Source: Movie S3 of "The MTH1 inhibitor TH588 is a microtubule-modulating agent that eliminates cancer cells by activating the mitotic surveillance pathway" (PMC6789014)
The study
TH588 is a compound developed as an inhibitor of the enzyme MTH1 and is toxic to many human cancer cell lines, but how it acts is disputed. The authors investigate its mechanism in H460 human lung cancer cells, using a CRISPR screen, fixed-cell staining, flow cytometry and live imaging.

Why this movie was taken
It is one of three live DNA movies of unsynchronized H460 cells: DMSO control (Movie S1), 4 µM TH588 (Movie S2) and 8 µM TH588 (this one, confirmed by its opening title card). The drug was added 2 h before imaging began. DNA is labelled with the live dye SiR-DNA (Hoechst), shown in greyscale; brighter means more dye signal from DNA. Cell outlines, spindles and microtubules are not labelled. Single panel after the title card. Images were taken every 10 min on an Olympus screening microscope; many frames in the file are repeats. No clock or scale bar is visible in the frames supplied, and total duration is not stated.

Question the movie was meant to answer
How do chromosomes behave as cells go through mitosis in 8 µM TH588, how long does mitosis take, and how does it end?

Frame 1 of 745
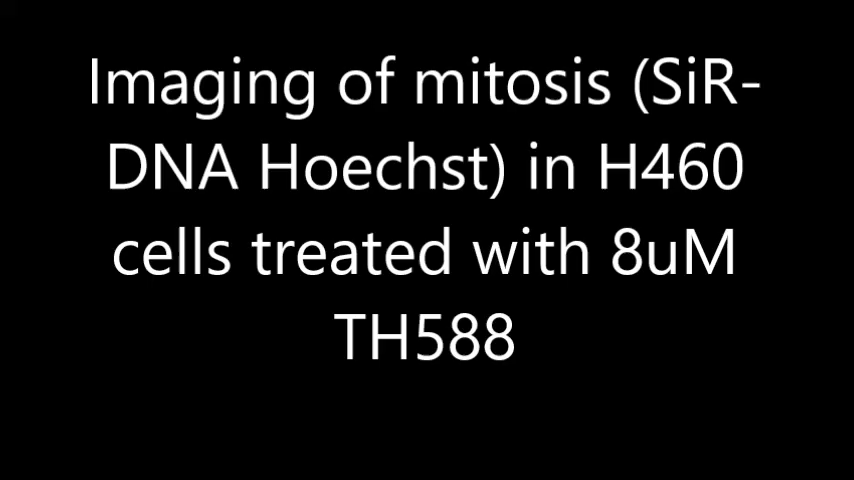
The system is an unsynchronized population of H460 human lung cancer cells, each copying its genome and then dividing it by mitosis. Normally the chromosomes condense, the nuclear envelope breaks down, and spindle microtubules capture each kinetochore and bring the chromosomes to a metaphase plate. Kinetochores without proper attachments keep the spindle assembly checkpoint active, which restrains the APC/C. Once all are attached, cyclin B and securin are degraded, sister chromatids separate and two nuclei reform; in many human lines this takes about an hour.

SiR-DNA, a Hoechst-based dye, reports only DNA, so condensation, alignment, segregation and nuclear shape can be followed, while the spindle and its attachments must be inferred. The experiment asks whether TH588 disturbs this sequence. If it acted mainly through MTH1, which clears oxidized nucleotides, damage to DNA would be expected; if it impaired the spindle, chromosomes should fail to align and cells should stall in mitosis, then die, divide abnormally or slip out undivided.

This frame is only the title card confirming 8 µM TH588, so no cell is visible yet. By the time imaging starts the cells have had the drug for 2 h, so some may already have entered mitosis under its influence.

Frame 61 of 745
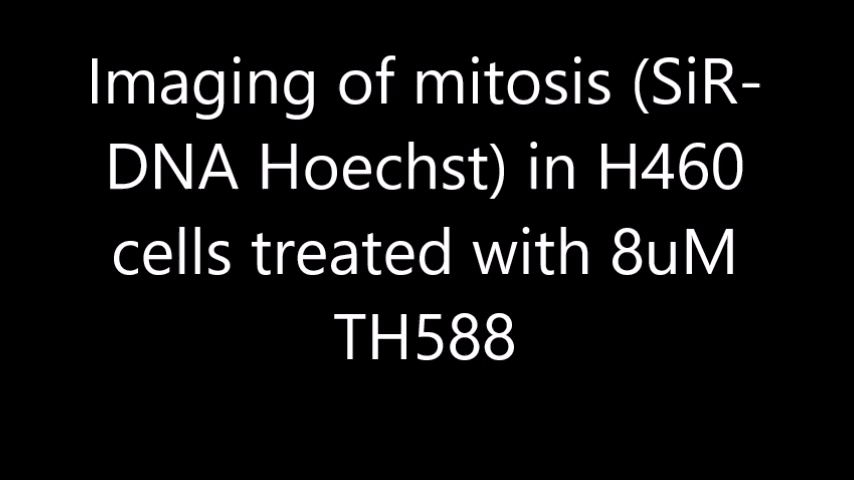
The H460 cells have not come into view yet: the title card still fills the movie, so this interval says nothing about how their chromosomes behave in 8 µM TH588. No biological time can be assigned to these frames either, so time spent in mitosis should be counted only from the first image of cells, which was taken about 2 h after the drug was added.

That head start affects how the first image should be read. Because the population is unsynchronized, most cells will probably be in interphase, with a few condensed. Any cell already condensed at that point has an unknown entry time, so its mitosis can be given only a minimum length. The cleanest measurements will come from cells seen to condense during the movie and followed until they divide, die or decondense.

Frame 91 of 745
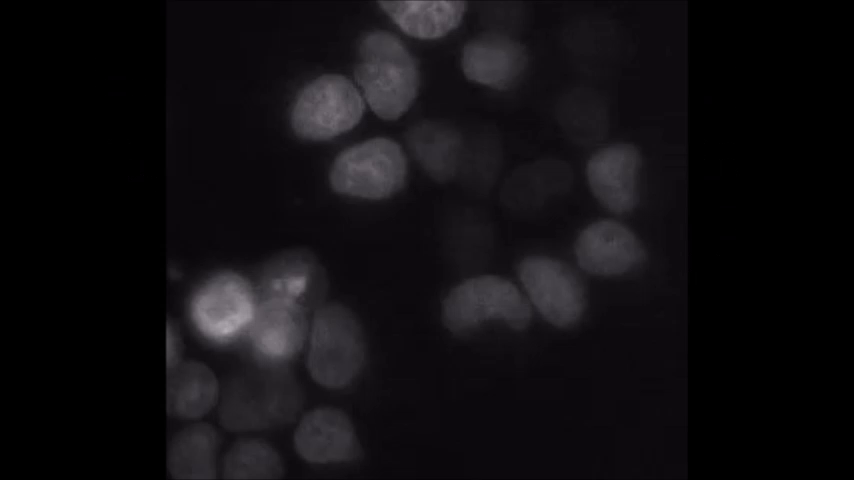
Most of these H460 cells are in interphase about 2 h or slightly more into TH588, as expected for an unsynchronized population. Their nuclei are smooth-edged ovals with finely textured chromatin and darker patches that are probably nucleoli, so their envelopes appear intact and their chromosomes uncondensed. One kidney-shaped nucleus is still interphase; its notch could predate the drug.

The exceptions sit together in one cluster. One cell has a bright, rounded DNA mass with a dimmer centre, which could be a nucleus condensing toward mitosis, a prometaphase ring of chromosomes, or a rounded cell above focus. Beside it lie small, compact bright DNA clumps, either condensed chromosomes or pyknotic fragments of a dying cell; one still image cannot decide. No clear metaphase plate or anaphase pair is visible.

Brightness differs widely between nuclei, probably through focus and dye uptake as well as DNA content, so condensation must be judged by shape and texture too.

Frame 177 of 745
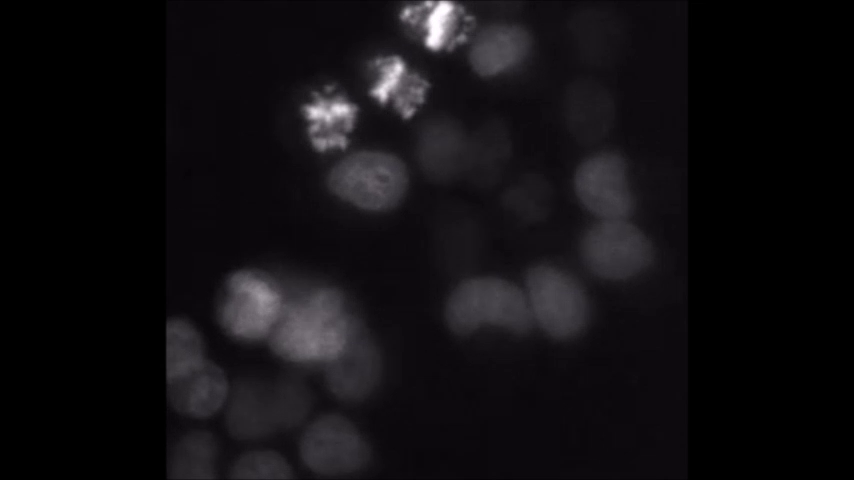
Three neighbouring H460 cells enter mitosis, and their chromosomes condense but do not all align. The uppermost condenses first and gathers a dense central plate over about 40–70 min, yet chromosome clusters stay on both sides of it and are still there now. It has been condensed for about 170 min without anaphase, already well beyond a normal mitosis. The two cells beside it condense about 90 min later, almost together: one passes through a ring-like prometaphase arrangement, and both now have uneven, partly gathered chromosomes. A fainter cell also seems to have condensed, but is too blurred to stage.

A plate flanked by stragglers suggests a bipolar spindle that captures many chromosomes but fails to bring the rest in from near its poles. The unaligned kinetochores probably keep the checkpoint active. Impaired microtubule dynamics would fit, though the spindle is unseen.

The bright rounded mass noted earlier stays diffuse, so it was probably not prometaphase; its neighbour's shifting clumps remain unresolved.

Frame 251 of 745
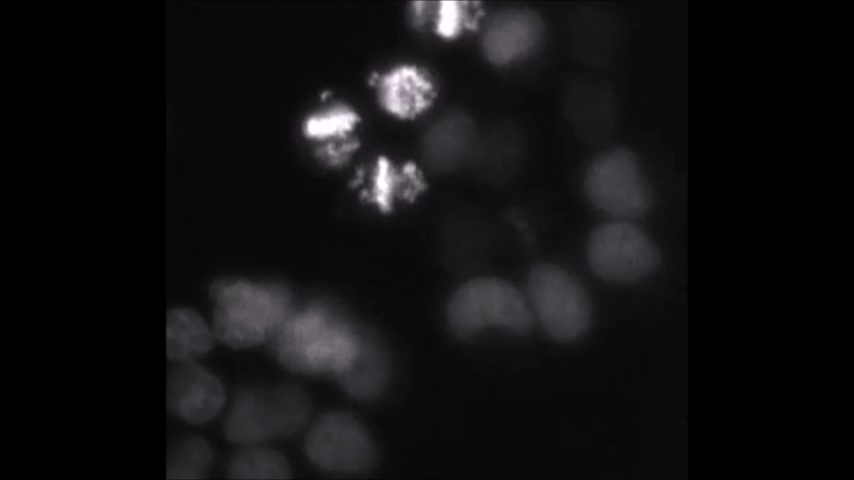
A fourth H460 cell enters mitosis and develops the same defect, while none of the bright condensed cells reaches anaphase. Its nucleus goes from finely textured to granular prophase chromatin, then within one more image to loose chromosomes, which gather into a plate over the next 30 min. The plate sharpens, but clusters remain on both sides. The leftmost cell also builds a dense plate, with a large cluster near one presumed pole and a small one near the other.

Capture and congression therefore work for most chromosomes, arguing against complete spindle loss; the polar minority persists. In other cells, CENP-E inhibition or mild microtubule disruption can give this pattern, and TH588 itself traps chromosomes near the poles in U2OS cells (PMC8657032), but DNA images cannot name the target. The middle cell forms a plate, then becomes a round, dim-centred mass, probably because its spindle rotated to show the plate face-on, though plate collapse is possible.

The uppermost cell has now been condensed for at least about 340 min, nearly 6 h, consistent with sustained checkpoint signalling.

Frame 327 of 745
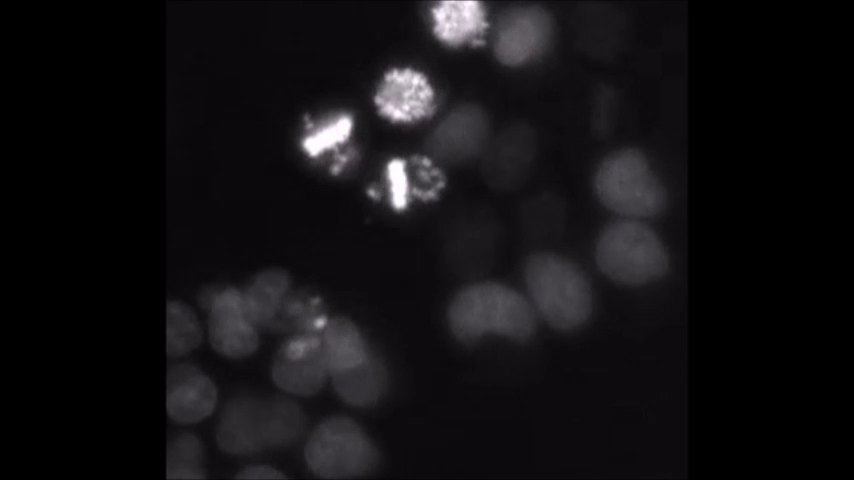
The four condensed H460 cells stay arrested for another 3 h without anaphase, and the uppermost has now been condensed for at least about 520 min. The lowest of them holds a sharp plate throughout while its polar chromosomes rearrange but never join it, ending as a ring-like cluster on one side. Its spindle therefore probably keeps its bipolar shape, while the stragglers keep the checkpoint active.

The leftmost cell's plate broadens into a granular mass, then returns as a tilted, tight plate with stragglers. Spindle rotation explains this most simply, and supports rotation in the middle cell, which briefly forms an oblique band; temporary loss of alignment is also possible. The uppermost cell now appears rounded too.

A very faint cell condenses within one image and gathers a bar-like plate in about 30 min. Its few stragglers are hard to see about 40 min later, so late congression can apparently succeed here. Another faint condensed shape becomes a dim rounded mass without visible division: possibly slippage, or a blurred plate turned face-on. In the crowded cluster, blurred masses resolve into rounded lobes and compact bright spots, perhaps multilobed nuclei and dying-cell fragments, though focus may contribute.

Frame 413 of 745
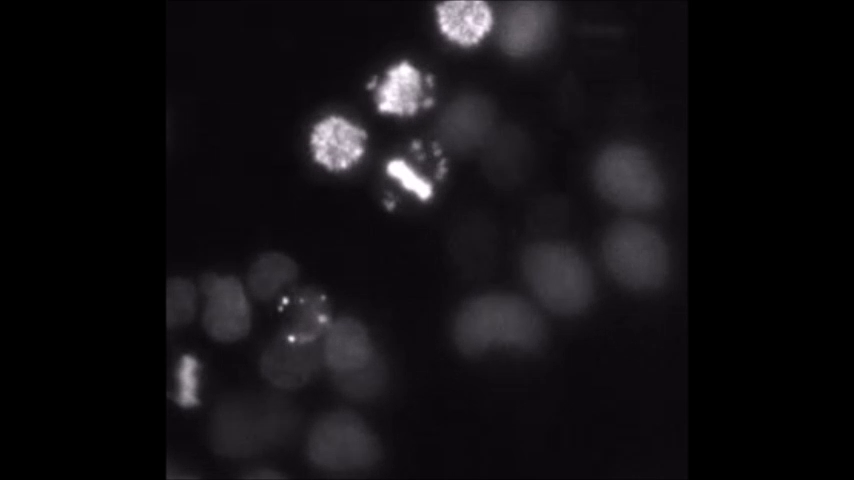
The first anaphase of the movie comes from the very faint H460 cell: its plate, with few or no visible stragglers for about 3 h, splits within two images into two parallel sets that broaden into paired nuclei. It divides about 250 min after condensing. Alignment therefore seems compatible with anaphase, but anaphase can follow it slowly.

The four bright arrested cells pass another 3 h or so undivided, the uppermost now at least about 720 min condensed. In the lowest cell the whole chromosome array rotates: its plate swings through about 50° while both groups of stragglers turn with it and stay on opposite sides. This strengthens the idea that a bipolar spindle turns as a unit, with stragglers held near its poles. The leftmost cell's plate gives way to a round granular mass within about 20 min, probably turned face-on; the middle cell's mass now has small clusters on both sides.

A fifth cell, at the edge of the cluster, condenses and builds a plate within about 30–40 min; its flanking chromosomes have almost all joined it. Another faint cell condenses and forms a bar. The faint rounded mass suspected of slippage becomes bar-like again, so it may never have left mitosis. Nearby, compact DNA spots become more distinct, possibly fragments of a dying cell.

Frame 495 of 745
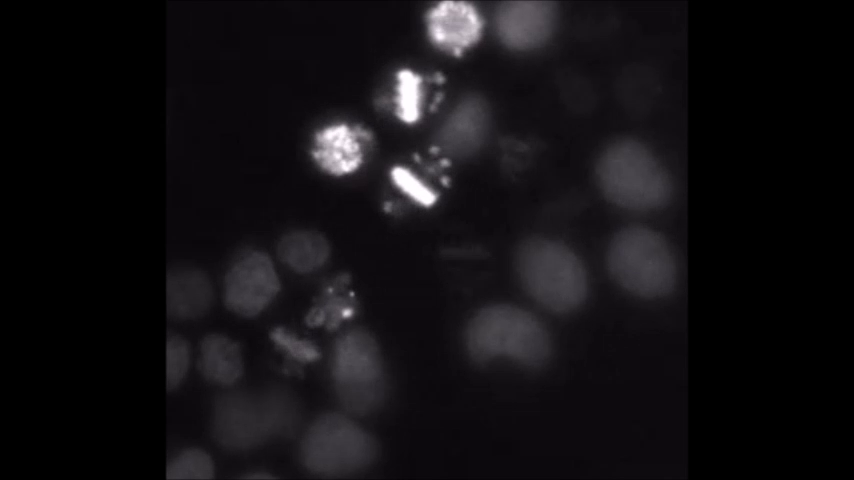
A second H460 cell completes anaphase in 8 µM TH588: the fifth cell, whose chromosomes had nearly all aligned, splits its plate into two parallel sets within one image, moves them apart and decondenses them into two small nuclei. It took about 200 min from condensation to anaphase, roughly half of that with an apparently complete plate, and shows no obvious lagging DNA at this resolution. The separation machinery therefore works once alignment succeeds, placing the drug's defect upstream, probably in bringing in and correctly attaching the last chromosomes. Why this cell escaped is unknown; cells may differ in sensitivity.

The original four do not divide, and the uppermost has now been condensed for at least about 910 min. The middle cell's round mass returns within about 20–30 min to a sharp plate with stragglers on both sides, favouring spindle rotation over collapse.

A sixth cell, beside the probable dying fragments, passes from granular prophase to an uneven plate with scattered chromosomes in about 50 min. A very faint cell also condenses and forms a bar-like plate, and another is condensing now, so new cells keep entering mitosis.

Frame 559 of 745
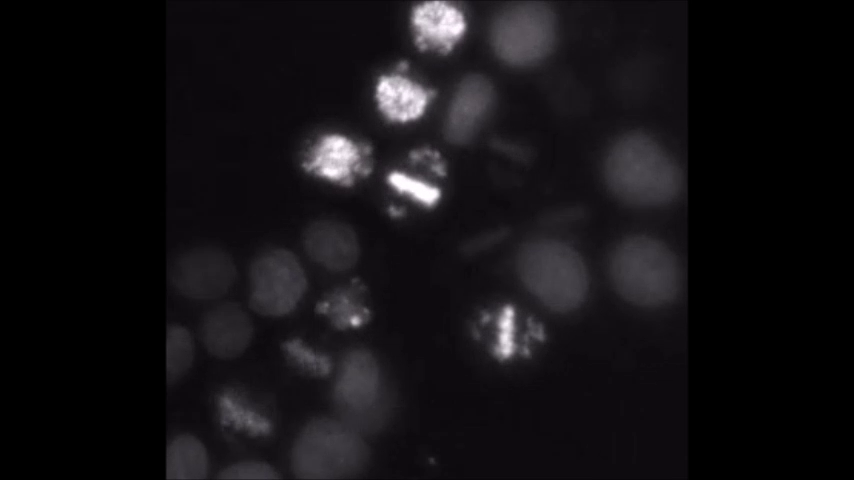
H460 cells keep entering mitosis in 8 µM TH588 and meet the same congression defect. The kidney-shaped nucleus, in interphase for about 16 h of imaging, turns granular in prophase, gathers a rough plate within about 40 min and sharpens it over the next hour or so, yet chromosome clusters remain on both sides. Long exposure has therefore not blocked its entry, arguing against a lasting G2 arrest from DNA damage here. A dim cell in the lower cluster also condenses and gathers an uneven plate within about 30 min.

None of the original four reaches anaphase; the uppermost has been condensed for at least about 1,060 min, nearly 18 h. The middle cell's plate tilts gradually, broadens and becomes a round mass, further support for spindle rotation. The sixth cell's plate also rounds up for about 50 min and returns.

Several very faint cells now show bar-like plates. One has held its plate for about 4 h, and another keeps a faint cluster on one side for about 2 h. Weakly labelled cells can therefore stall with stragglers too, so heavy dye loading is unlikely to be the sole cause of the arrest.

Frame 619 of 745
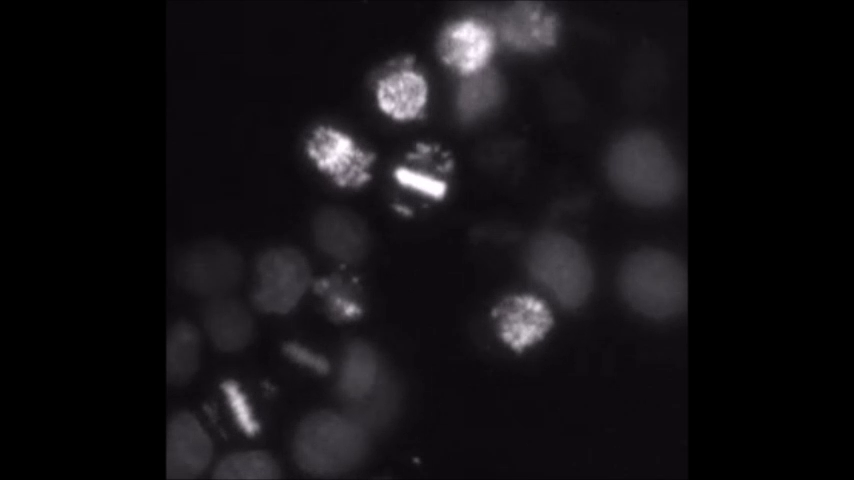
The H460 arrest is now a very prolonged hold: none of the original four reaches anaphase, decondenses or fragments, and the uppermost has been condensed for at least about 1,200 min, or 20 h. The lowest has been held for about 1,000 min, yet its plate is still tight, with chromosome groups on both sides. Bipolar tension and sister cohesion therefore probably persist there, and neither polar group is absorbed, so time alone does not rescue congression.

The leftmost cell changes: chromosomes gather increasingly on both sides of its round mass until a central band lies between two broad lobes and the array lengthens. Rotation could expose polar groups, but scattering from the plate is possible; in other cells it follows extended metaphase through partial cohesion loss (PMC3149067).

The formerly kidney-shaped cell's plate broadens into a round granular mass over about an hour. Rotation is likely, but without a returning plate, loss of alignment remains possible.

Both plates in the lower cluster tighten; the brighter one retains faint stragglers, while its neighbour, the sixth cell, shows none clearly. A nucleus beside the uppermost cell turns granular, probably entering mitosis. The faint bars blur without resolved sister pairs, leaving their fate uncertain.

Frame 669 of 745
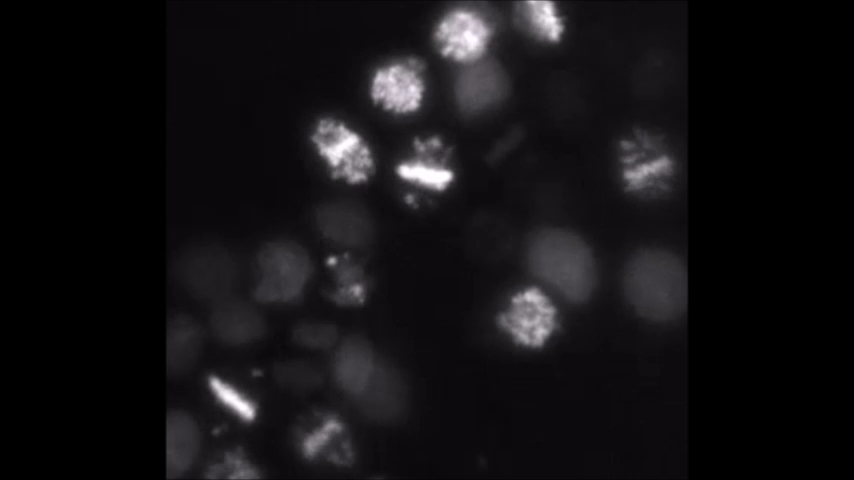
The sixth H460 cell finally divides: its plate, without clear stragglers for several hours, splits within one image into two sets that decondense into small paired nuclei. This comes about 530 min, nearly 9 h, after its chromosomes condensed, so even a very long arrest can end in division. The wait with an apparently full plate suggests that some kinetochores stayed faulty until late, or that stragglers lay out of focus. Its brighter neighbour keeps a tight plate and small chromosome spots on both sides, fewer than before, and does not divide. Late congression may be slow rather than impossible in some cells.

The original four remain condensed, the uppermost for at least about 1,320 min. The leftmost keeps its band between two lobes. The formerly kidney-shaped cell's plate returns with stragglers, then rounds up again, favouring spindle rotation over lost alignment.

New cells still enter mitosis. The cell beside the uppermost, a nucleus at the far side and one in the lower cluster each form a plate within about 20–50 min of turning granular, yet chromosomes remain off it. Another begins condensing at the cluster's edge.

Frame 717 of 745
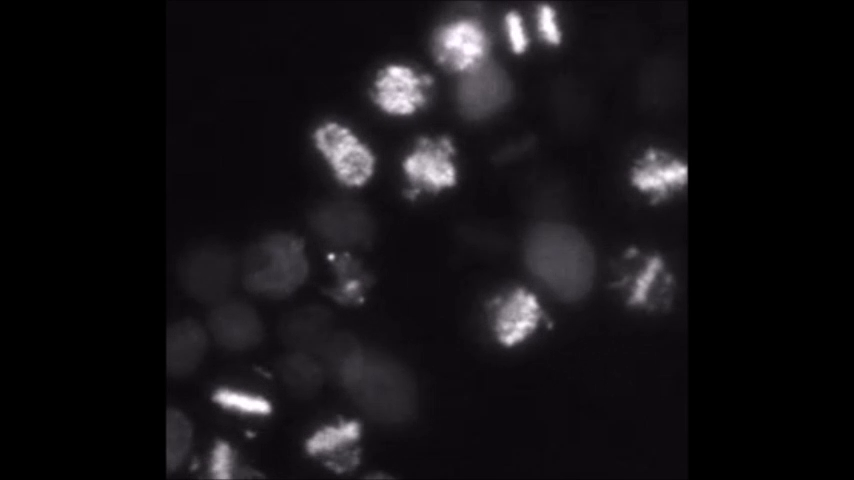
The cell beside the uppermost one now reaches anaphase, although its H460 neighbours stay arrested. Its broad, rather granular plate splits within one image into two compact parallel sets, roughly 230 min after its nucleus turned granular. Chromosomes flanked the plate for most of that time, but none is clear in the last images before the split, and no lagging DNA is resolved, so it probably satisfied the checkpoint.

None of the original four clearly divides; the uppermost has been condensed for at least about 1,430 min. The lowest cell's long-held plate broadens into a granular mass over about 40 min, probably by rotation, although plate loss after prolonged arrest is possible. The leftmost cell's central band fades between two rounded lobes without the lobes moving apart. Spindle tilt could do this; scattering through cohesion fatigue, meaning sister separation without anaphase onset, is an alternative.

Entry also continues: a smooth nucleus at the far side turns mottled, then gathers a plate within 20–40 min, leaving chromosomes on both sides. Its neighbour's plate loosens, then becomes denser with fewer stragglers, suggesting slow, reversible congression or a changing view.

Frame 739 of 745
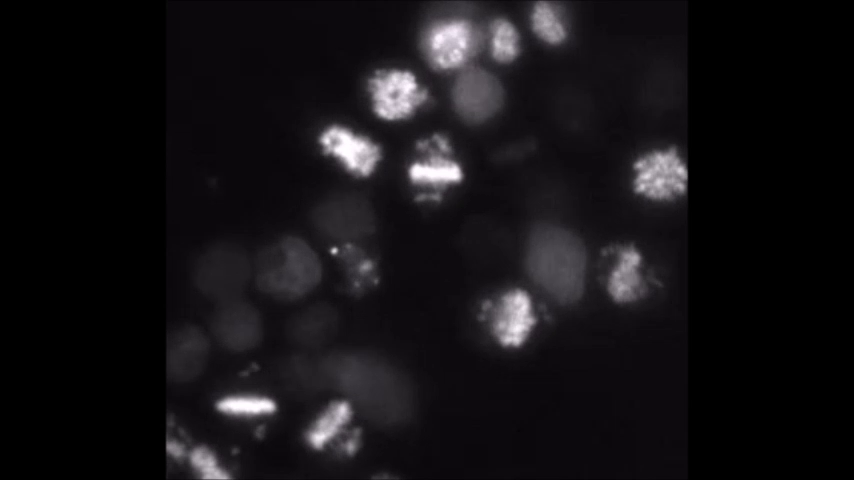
The lowest of the original four H460 cells regains a sharp plate over about 20–30 min, with chromosome groups on both sides. This supports spindle rotation over plate loss, so a bipolar array still seems to hold after more than 21 h. The leftmost cell's two lobes draw together into a denser, narrower mass within about 30 min. Simple tilt would not obviously narrow the array, so further compaction or a shortening spindle are also possible; this does not settle whether cohesion was lost. The middle cell shows a rosette with a dim centre, as expected for a plate seen face-on. None of the four divides, and the uppermost has been condensed for at least about 1,480 min.

The recently separated sister sets broaden into small oval masses, so that cell is exiting mitosis. In contrast, the far-side cell's plate becomes a round granular mass, through rotation or lost alignment. A nucleus beside the lower cluster condenses within about 10 min, so entry continues. Near the movie's end, some cells have divided after delay, but the long-arrested ones have no visible outcome.

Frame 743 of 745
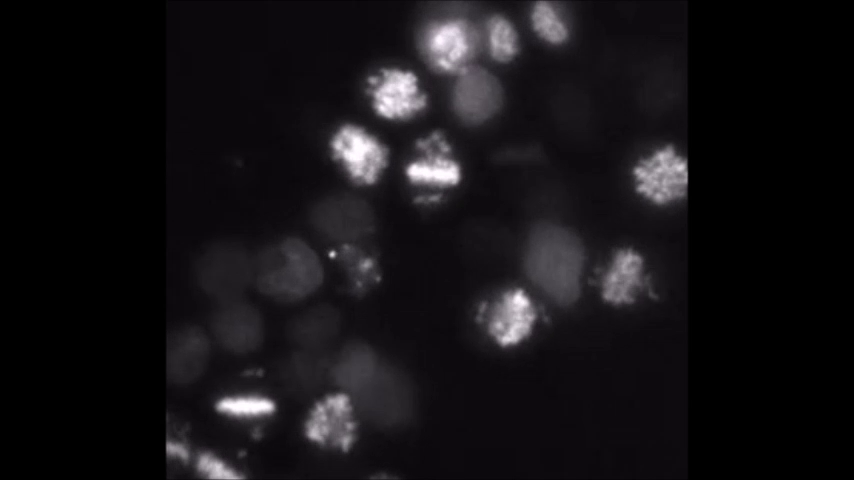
The H460 cells end the movie with the arrest unresolved. Over this last interval, about one image, none of the original four divides, decondenses or fragments, so the uppermost has been condensed for at least about 1,490 min, almost 25 h. The lowest keeps its plate between two groups of unaligned chromosomes, implying that a bipolar spindle still holds most chromosomes while the checkpoint probably stays on. The leftmost cell's elongated mass becomes a broader oval and the middle cell's dim centre fills in, most simply by tilting.

In the lower cluster, a cell with a short plate and chromosomes to one side becomes a round granular mass, through rotation or lost alignment; its neighbour keeps a tight plate with small stragglers. The two sister sets beside the uppermost cell remain small, separate ovals.

Overall, 8 µM TH588 allows entry but impairs late congression: a few cells divide after delays of about 3–9 h, while others stall for most of a day. This fits a spindle-level effect, though DNA images cannot identify the target or the arrested cells' eventual fate.

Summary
Mitosis is a checkpoint-gated sequence: chromosomes condense, spindle microtubules bring them to a plate, and anaphase normally waits until kinetochores are attached. Here H460 cells, already 2 h in 8 µM TH588, entered mitosis throughout about 25 h of imaging (153 distinct images at 10 min intervals). Most brightly labelled cells formed a plate, often within 20–60 min of condensing, but chromosome clusters stayed on both sides. Four neighbours that condensed early never visibly divided, decondensed or fragmented: they stayed condensed for about 21–25 h, the uppermost for at least about 1,490 min. The lowest repeatedly showed a tight plate between two groups of stragglers. Plates also became round masses and returned, probably because spindles rotated. Four other cells reached anaphase, about 200, 230, 250 and 530 min after condensing, with no clear stragglers on their plates beforehand. In the matching DMSO movie most cells took about 40–60 min. Impaired late congression with sustained checkpoint signalling is the likeliest explanation.

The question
This movie answers the question partly. Chromosome behaviour is clear: cells condense and gather most chromosomes, but a minority stay off the plate (frames 177, 251, 559 and 669). Duration varies from about 200–530 min in cells that divided to at least about 1,490 min in the uppermost cell, with arrest unfinished at frame 743. Endings are only partly shown: a very faint cell's anaphase by frame 365, the fifth cell's by 439, the sixth cell's by 649, and separated sister sets at 717–743. No followed mitosis clearly ended in death. One suspected slippage is weakened because bar-like DNA returned at the same place. The arrested cells' fate and the molecular target cannot be determined from this movie alone.

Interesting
First, unaligned chromosomes persist on both sides of a tight plate for up to a day. In U2OS cells, TH588 prematurely stabilizes end-on microtubule attachments on polar chromosomes, so they cannot congress (PMC8657032); the same may happen here. I am confident of the pattern, not the cause. Kinetochore, Mad1 and tubulin imaging in H460 cells, with a CENP-E assay, would test this.

Second, whole chromosome arrays turn, and plates alternate with round masses. TH588 removes almost all astral microtubules in metaphase-arrested U2OS cells (PMC8657032), which might leave spindles free to rotate. Rotation is likely; whether TH588 increases it is unknown, because a plate in the DMSO movie also turned shortly before anaphase. Three-dimensional tubulin and centrosome imaging against DMSO would separate rotation from plate collapse.

Third, after many hours the leftmost cell's chromosomes came to lie in two lobes around a fading band. Extended metaphase can scatter chromosomes through partial loss of cohesion, with spindle rotation (PMC3149067), although suppressed microtubule dynamics reduces this. This is tentative, as tilt could contribute. Chromosome spreads or paired centromere labels after 16–24 h of arrest would show whether sisters had separated.

